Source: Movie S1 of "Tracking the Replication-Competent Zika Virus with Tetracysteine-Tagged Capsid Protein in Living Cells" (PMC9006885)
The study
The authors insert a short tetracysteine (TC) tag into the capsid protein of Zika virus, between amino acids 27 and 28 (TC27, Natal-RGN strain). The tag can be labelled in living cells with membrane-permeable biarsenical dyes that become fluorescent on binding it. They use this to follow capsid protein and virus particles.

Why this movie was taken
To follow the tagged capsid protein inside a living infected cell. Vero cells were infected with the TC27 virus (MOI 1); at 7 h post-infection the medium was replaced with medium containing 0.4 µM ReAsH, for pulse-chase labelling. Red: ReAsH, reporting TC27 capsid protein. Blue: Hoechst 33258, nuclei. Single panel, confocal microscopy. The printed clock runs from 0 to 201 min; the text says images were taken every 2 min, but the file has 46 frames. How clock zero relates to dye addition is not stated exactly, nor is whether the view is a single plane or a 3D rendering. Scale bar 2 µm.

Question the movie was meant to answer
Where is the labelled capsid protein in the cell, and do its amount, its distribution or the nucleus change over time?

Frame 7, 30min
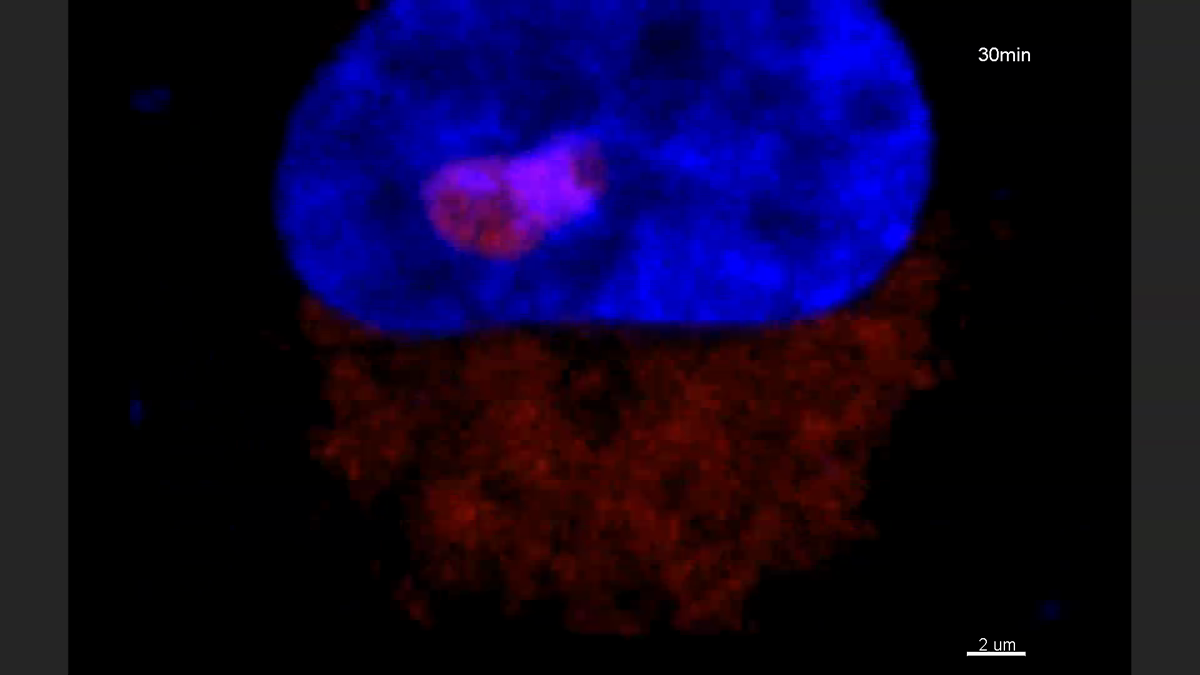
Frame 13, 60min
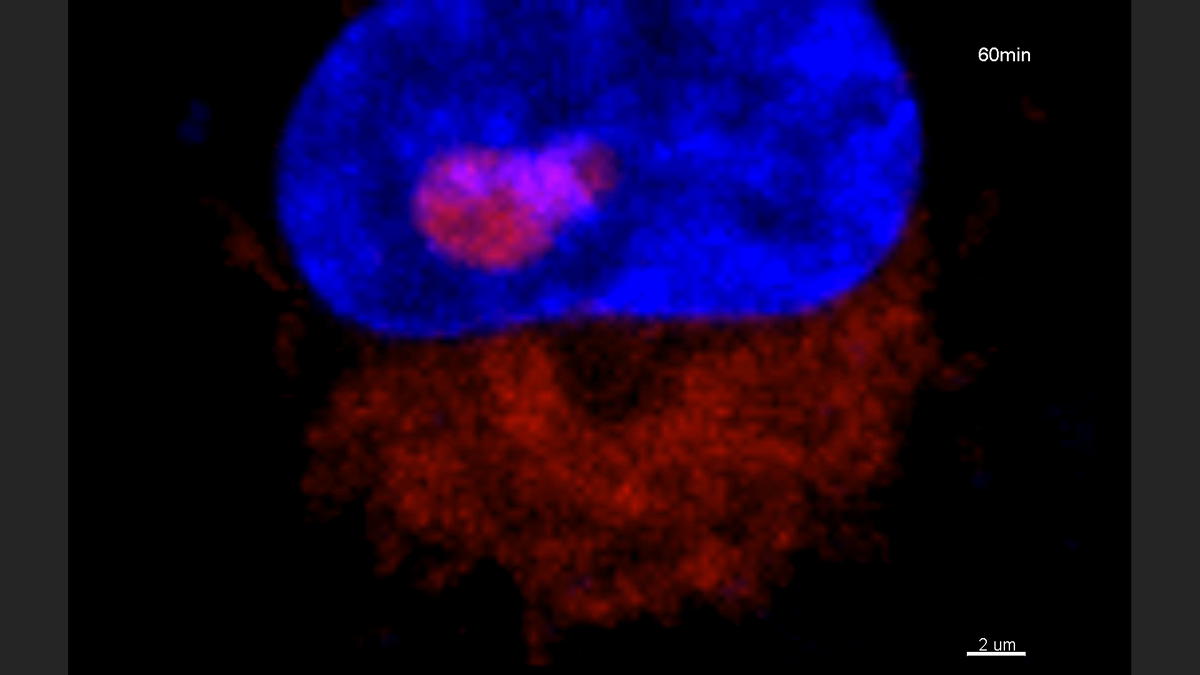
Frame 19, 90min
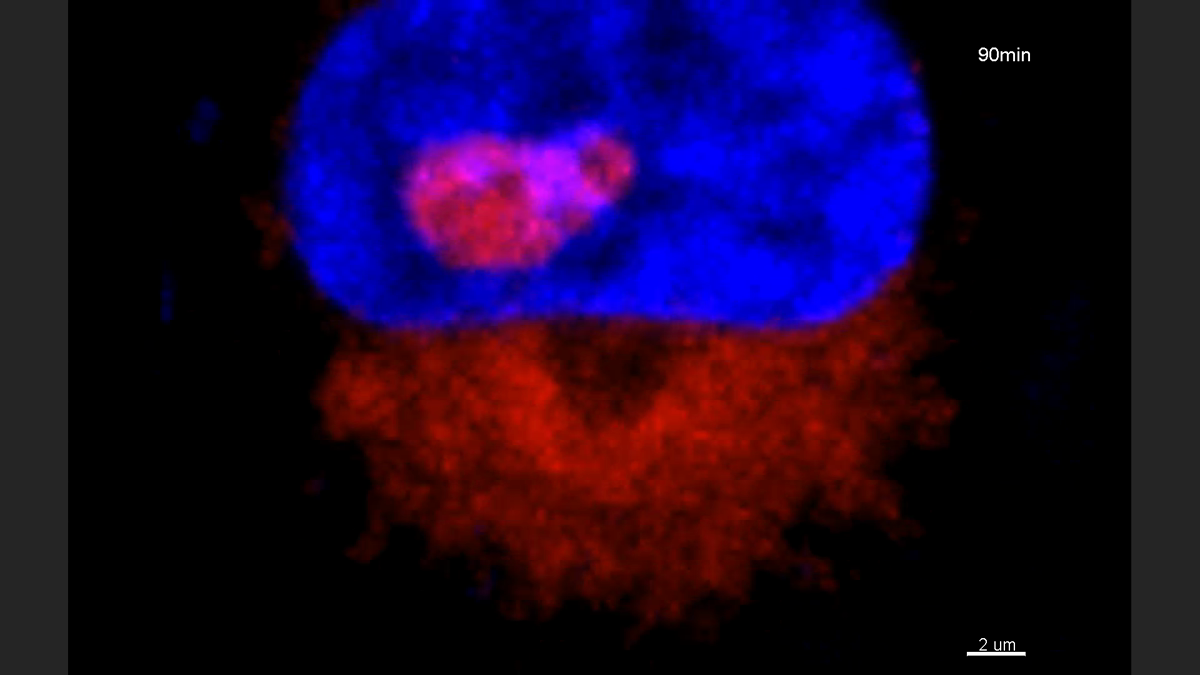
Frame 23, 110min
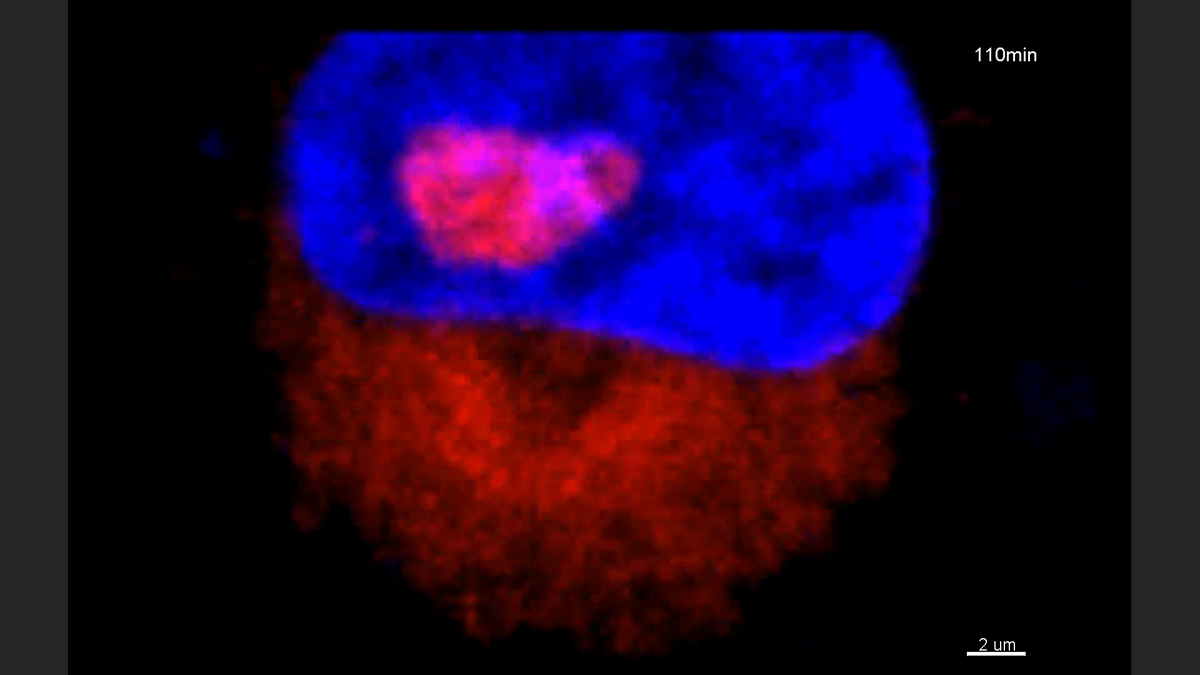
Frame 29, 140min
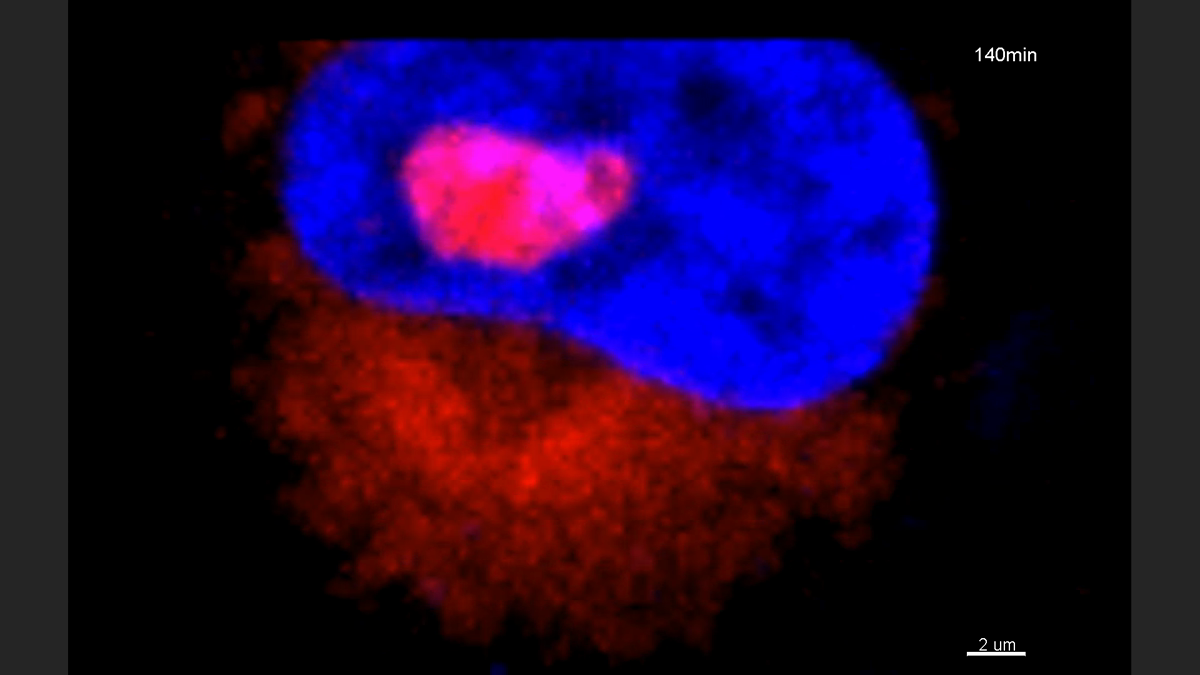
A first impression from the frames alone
The presumed nucleolus enlarges by about 70% while chromatin opens around it. Seen: the labelled body grows from about 16 to 28 µm² between 30 and 110 min (earlier notes). A Hoechst-poor gap opens under its larger lobe and the dense chromatin clump between the lobes shrinks, while the nucleus keeps its width. Known: flavivirus capsid is basic, binds RNA and can enter nucleoli. Inference: stored capsid may swell the nucleolus, or altered ribosome production may enlarge it. The Hoechst gap is partly independent evidence, because ReAsH brightness alone cannot create it. A slow focus shift toward the middle of the nucleolus could mimic all of this.

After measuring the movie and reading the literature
Zika-labelled nucleolus looks larger over one hour
In one Zika-infected cell, the part of the nucleus that stores the viral capsid protein looks about 1.7 times larger in cross-section over 85 minutes, but one apparent plane of one cell without controls cannot show whether it truly swelled, or why.

What cannot be tested comes first. There is no volume measurement, nucleolar marker, or mock or untagged time-lapse, so neither true swelling nor a viral cause is shown. The growth is seen in 1 of 1 nucleolus in Movie S1 and in 0 of 2 in Movie S2, which starts at 13 hpi.

The capsid-labelled body does get larger in the image. Its half-maximum area, which a simple rise in brightness does not alter, goes from 17.3 to 30.8 µm² between 30 and 115 min, mostly after 55 min, then plateaus and shrinks slightly. Brightness can mislead: in Movie S2, red area in one nucleolus grows 58% from very dim to bright while green area changes about 10%. In the brightness range that matters here, however, it adds only 6-10%, and a black-level cut at most 14%.

The Hoechst evidence is partly as described. The Hoechst-poor area under the body grows from 2.6 to 11.2 µm² while such holes elsewhere stay near 4 µm². Raw Hoechst there falls from 175 to 139 by frame 19 as other chromatin brightens, then partly recovers. But chromatin around the body does not open: the ring 1-2 µm outside stays at 0.83 and 0.82. The bright clump keeps its absolute area and shrinks only relative to a brightening, clipping nucleus.

Two readings remain: the nucleolus enlarged or flattened (about 55%), or the section came to cut it nearer its middle (about 30%). For the first, chromatin beside the body moves outward 0.25 µm, more than at any of 256 overlapping sham centres, and moves inward later when the body shrinks. Distant chromatin is as well preserved during growth as in the following stable interval (0.83 v 0.82), while chromatin at the body is less so. Against it, chromatin moves less than the 0.39 µm expected if fully pushed by the 0.64 µm outline shift, strain elsewhere is considerable and the nucleus is reshaping. A section sliding through a rounded nucleolus could also look like outward flow.

The paper reports only more ReAsH at nucleoli and a concave nucleus; Fig 5A shows the larger body without comment. The nearest result, PMC5709411, has the opposite sign: NPM1-defined nucleolar area falls in fixed neural cells over days. What would be new is the live, hour-scale increase in one Vero cell. Capsid storage, ribosome production, fresh medium and Hoechst illumination are all untested causes. It is a modest lead for z-stack volumes.

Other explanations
1) The section comes to cut the nucleolus nearer its middle (slow focus drift or nuclear roll/tilt): about 30%. FOR: at first the red outline overlies bright Hoechst, as if chromatin lay above or below it; Hoechst is lost under the outline, not around it; chromatin moves less than the rim; the nucleus deforms. A moving hole edge in a new section could also give apparent outward flow, so a check does not exclude this. AGAINST: distant chromatin is not extra decorrelated, other Hoechst holes stay constant, edge width is constant.
2) Incomplete early labelling or thresholding: about 10% as main cause. FOR: red area depends strongly on brightness when very dim (+58% in one S2 nucleolus). AGAINST: small effect in the matched range and the Hoechst hole grows too. ReAsH quenching of Hoechst is unlikely: Hoechst under the body is nearly flat after frame 19 while ReAsH rises from 160 to clipping.
3) If growth is real, the cause may be fresh Opti-MEM, Hoechst with near-UV light, or ordinary nucleolar dynamics, not the virus. Untestable here; included in the 55%.
4) Other: about 5%.

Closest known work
Nearest opened: PMC5709411, Zika infection and overexpressed Zika capsid in rat/human neural cells. Same: Zika infection or nucleolar capsid with altered nucleolar structure. Differs: fixed cells at days, and NPM1-defined nucleolar territory and signal DECREASE, the opposite sign (NPM1 area and capsid area need not agree). What is left as new: a live, roughly one-hour increase in capsid-defined cross-section with a plateau, in one Vero cell. PMC8303250 (opened): review; dengue capsid enters the granular component and displaces nucleophosmin; no flavivirus nucleolar enlargement in passages read. PMC9302821 (opened): AAV2 and nucleolar reorganisation; no enlargement in passages found. PMC8397897 (abstract only): DENV/ZIKV capsids form liquid droplets with nucleic acids in vitro. PMC5962532 (abstract only): SiR-Hoechst DNA-damage response, a different dye. Tiwary and Cecilia 2016 on dengue capsid kinetics, cited in PMC5709411, was not found by search.

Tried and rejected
Fixed-threshold areas rejected as brightness-dependent. Clump area above 1.3 x reference rejected after frame ~20 because the threshold nears the 255 ceiling. Small-patch chromatin matching had no floor; redone with larger patches and a mirrored-image floor. Local strain map too variable to be decisive; replaced by the sham-centre test, whose 256 centres overlap and are not independent. First edge-width script failed, redone. Searches for flavivirus nucleolar enlargement found no report; they match titles and abstracts only.

